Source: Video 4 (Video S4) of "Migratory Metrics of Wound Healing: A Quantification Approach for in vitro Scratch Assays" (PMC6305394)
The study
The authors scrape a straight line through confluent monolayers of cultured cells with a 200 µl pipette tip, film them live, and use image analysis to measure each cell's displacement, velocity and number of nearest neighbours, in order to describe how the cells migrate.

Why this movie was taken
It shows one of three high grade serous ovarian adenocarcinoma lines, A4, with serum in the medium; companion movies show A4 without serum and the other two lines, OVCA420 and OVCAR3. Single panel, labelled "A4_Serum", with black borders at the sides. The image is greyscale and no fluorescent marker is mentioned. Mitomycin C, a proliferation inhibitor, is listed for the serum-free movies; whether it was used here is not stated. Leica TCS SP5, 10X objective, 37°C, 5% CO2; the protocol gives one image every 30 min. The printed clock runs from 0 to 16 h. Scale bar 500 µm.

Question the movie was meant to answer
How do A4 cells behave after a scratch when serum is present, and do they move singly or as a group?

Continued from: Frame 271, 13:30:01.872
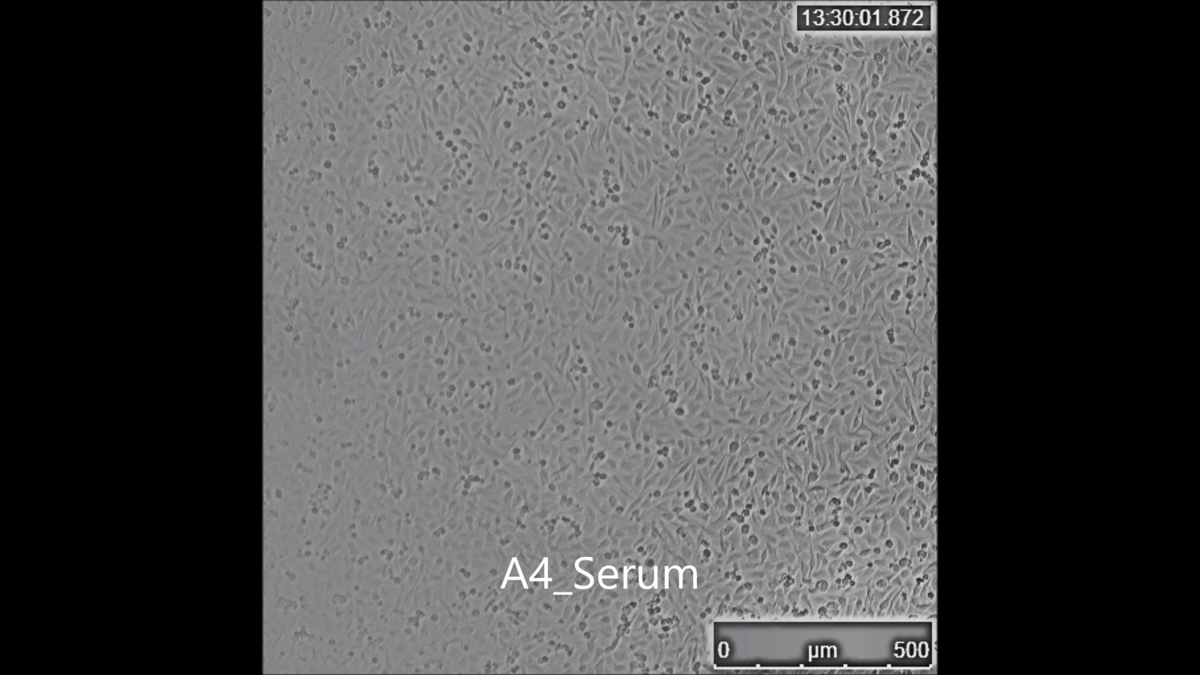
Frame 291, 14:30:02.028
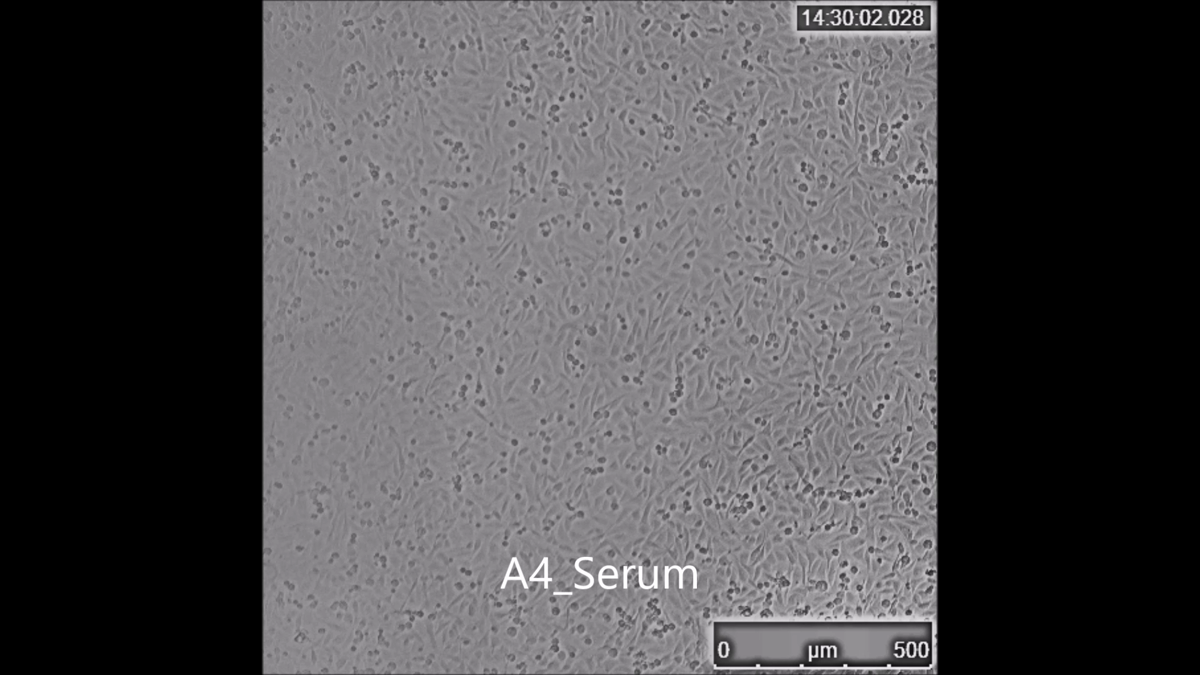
The A4 layer stays closed and motile, but its local order can outlast individual neighbour contacts. In the upper flank, spindle cells converge in a fan that remains recognisable for the whole hour while shifting by a few tens of micrometres and changing its details. My earlier impression that spindle arrays rearrange within half an hour was therefore too general. In other dense layers of elongated cells, steric contact alone can produce such local alignment, so strong junctions are not required.

A rounded cluster nearby holds position throughout, with a tapered cell beside it at 14:00 and 14:30. In the lower flank, by contrast, rounded cells line up by 14:30 into a row roughly 150 µm long. Crawling neighbours probably gathered them there, although drifting loose cells could do the same.

At least one large round cell near the fan seems to keep its place for the hour without visible daughters, so rounding alone still does not establish division.

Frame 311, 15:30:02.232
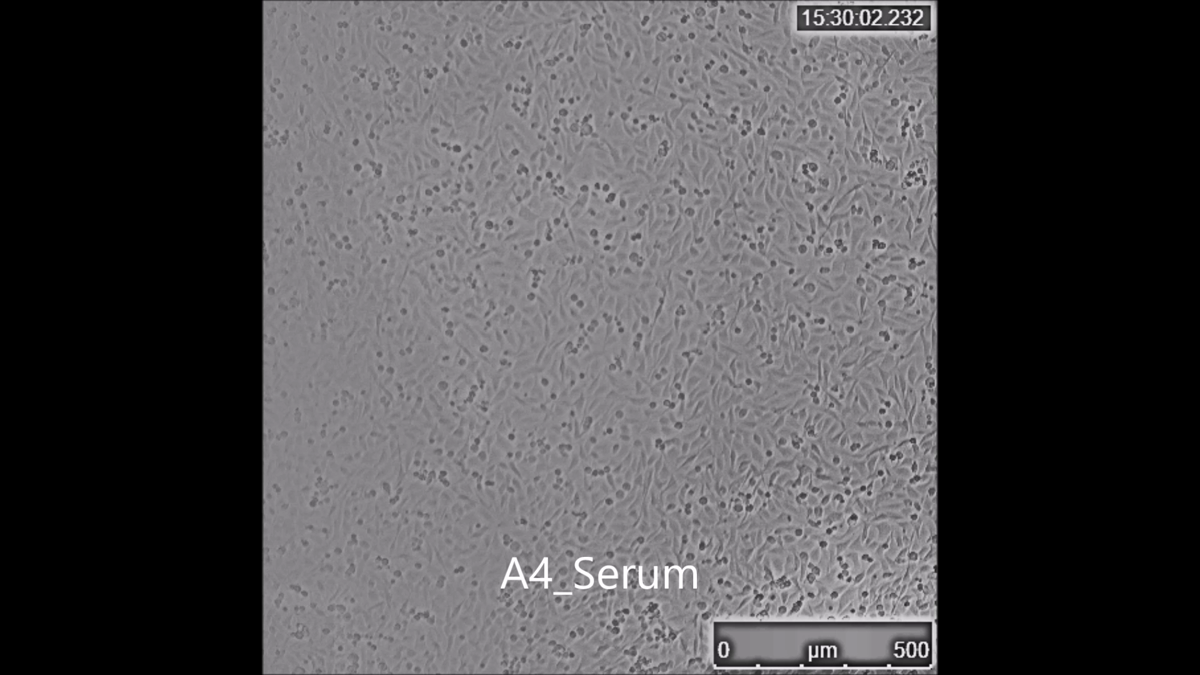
The A4 layer stays closed and motile, and crawling continues to undo local order. In the lower flank, the row of rounded cells is already broken into uneven groups by 15:00 and scattered by 15:30. This row was therefore a brief gathering rather than a firmly bonded chain, probably pulled apart by the spindle cells beneath and around it. A neighbouring rounded cluster loosens but stays in place, so there is still no sheet-wide flow.

Below them, roughly parallel spindle cells bend into arcs, while the fan in the upper flank loses its clear convergence by 15:30. Steric alignment can thus last an hour or more, yet remains fluid.

In the lower flank, a large smooth round cell at 15:00 gives way to a close pair about 20–25 µm away at 15:30. A large round cell has stood at about that place since 13:00, so if it is one cell it stayed round for some two hours, long for an ordinary mitosis. A delayed division fits, but half-hour sampling cannot exclude arriving neighbours or loss of the cell. Loosely coupled crowd migration remains the best reading.

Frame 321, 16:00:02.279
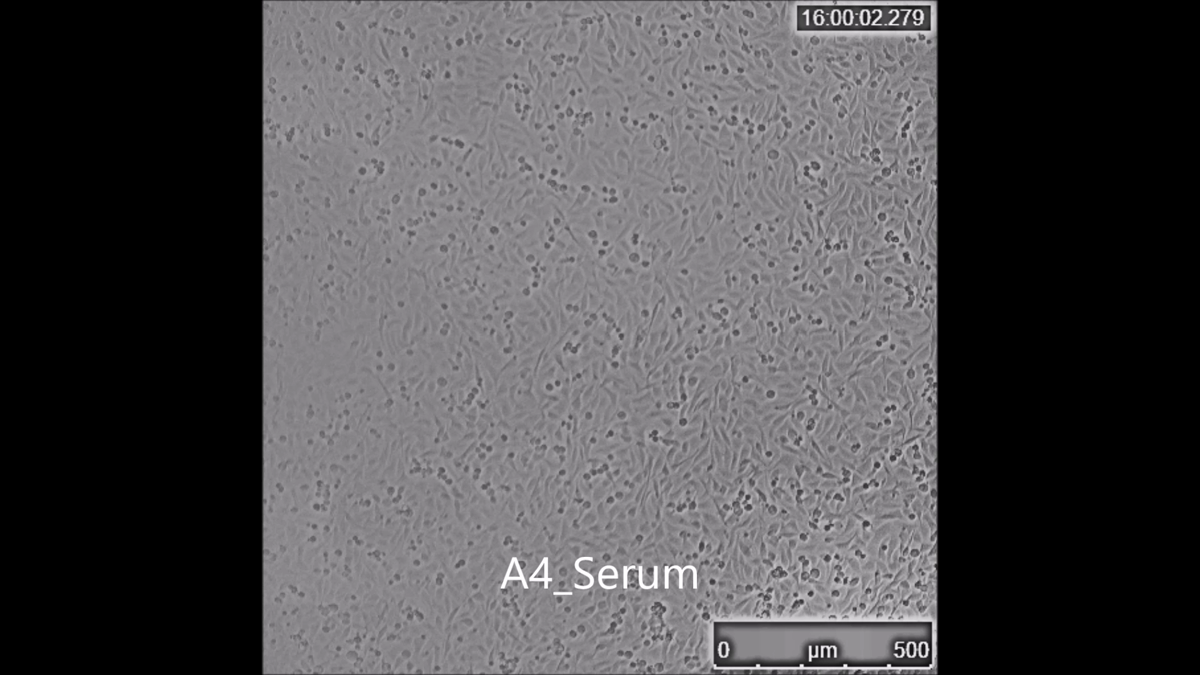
The A4 layer ends the movie closed but still motile, with individual cells crawling through a population that shows no overall drift. In the lower flank, spindle cells radiating around a small pale patch at 15:30 have lost that arrangement by 16:00, and nearby slender cells form new slanted arrays. Yet three separate rounded cells there keep their spacing to within about 10 µm, and two rounded clusters stay in place, so the reshuffling of flat cells does not carry everything above or among them. The reshuffling has also eased: in the flanks, flat cells now keep about twice as much of their pattern from one half hour to the next as they did around closure, so crowding or fading drive probably slows them without stopping them.

Between the clusters, the close pair of 15:30 is now part of a group of about four rounded cells, at least one still large, which fits division or local gathering. Another large round cell stays round and yields no visible daughters, so the contribution of proliferation remains open.

Overall, A4 cells in serum closed the wound as a dense but loosely coupled crowd, neither a tightly joined sheet nor independent escapees. The role of serum, and of junctions, is inferred rather than measured here.

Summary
Scratching the A4 monolayer gives crowded cells a free edge, and they crawl into it from both sides. At 0 h, compact edge cells face a gap of about 300–450 µm. By 1 h both fronts have advanced roughly 40–60 µm in many places, while scraped cells in the gap re-attach and flatten. The advance then eases to about 30–35 µm/h per front; by 2.5 h the gap is about 150–215 µm, with spindle and crescent cells loosening the upper rim. The fronts meet along most of their length at 4–4.5 h and mix rather than join cleanly. The flanks thin by about a sixth as flat cells fill the sparse former wound, nearly erasing the density difference by 8.5 h. From there to 16 h the layer stays closed while cells keep changing neighbours without overall drift, more slowly toward the end, and elongated cells in the former wound lie across it two to three times as often as along it. Protrusion, release from crowding and contact inhibition of locomotion probably drove closure, with serum supporting motility. These mechanisms are inferred. Initial closure was too fast for division to explain alone; round cells giving way to pairs near 12 h suggest that some division occurs later.

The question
In serum, A4 cells close the wound quickly and advance as a dense, loosely coupled crowd. They share a direction, yet many edge cells have bare substrate around them, and some rounded clusters behind the lower front stay put while neighbours rearrange. The few tapered cells ahead of the lower front at 1 h were mostly scraped cells that had resettled, and were soon caught up, so sustained single-cell escape was not seen.

The movie answers the closure question clearly (0, 1, 2.5 and 4.5 h) but the single-or-group question only partly. In the serum-free companion, treated with mitomycin C, a wider gap of about 490 µm was still about 240 µm at 4.5 h and closed only around 10 h, with cells staying more polygonal. Serum therefore goes with faster and looser migration, though mitomycin C, not listed for the serum movies, also differs. Half-hour sampling prevents reliable tracking, and junctions are unlabelled.

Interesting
1. A4 cells keep reshuffling for about 12 h after the fronts meet, easing but not stopping. This could mean weak contact inhibition or insufficient density for jamming. I am confident of the movement, not the cause. Tracking at 5 min intervals across seeding densities, with and without serum, would test it.

2. Cells well behind the wound become more spindle-shaped by 1–2.5 h. A signal spreading from the edge, unloading, or a response to fresh serum could explain this. The scratched serum-free sheet shows much less of it, so an edge alone is probably not enough. Lysophosphatidic acid, one candidate serum factor, drives actomyosin changes and migration in other high grade serous cells (PMC10091871). An unscratched control with the same medium change, plus an ERK reporter, would separate these.

3. Rounded cells persist as clusters and brief rows, become more numerous after about 12 h, and many lie in the former wound by 16 h. They could be dividing, dying, or weakly attached living cells resembling those that disseminate in ovarian cancer. A few large ones give way to pairs, but others stay round for two hours. Nuclear and death reporters, gentle washing and replating, and mitomycin C in serum would test these possibilities.

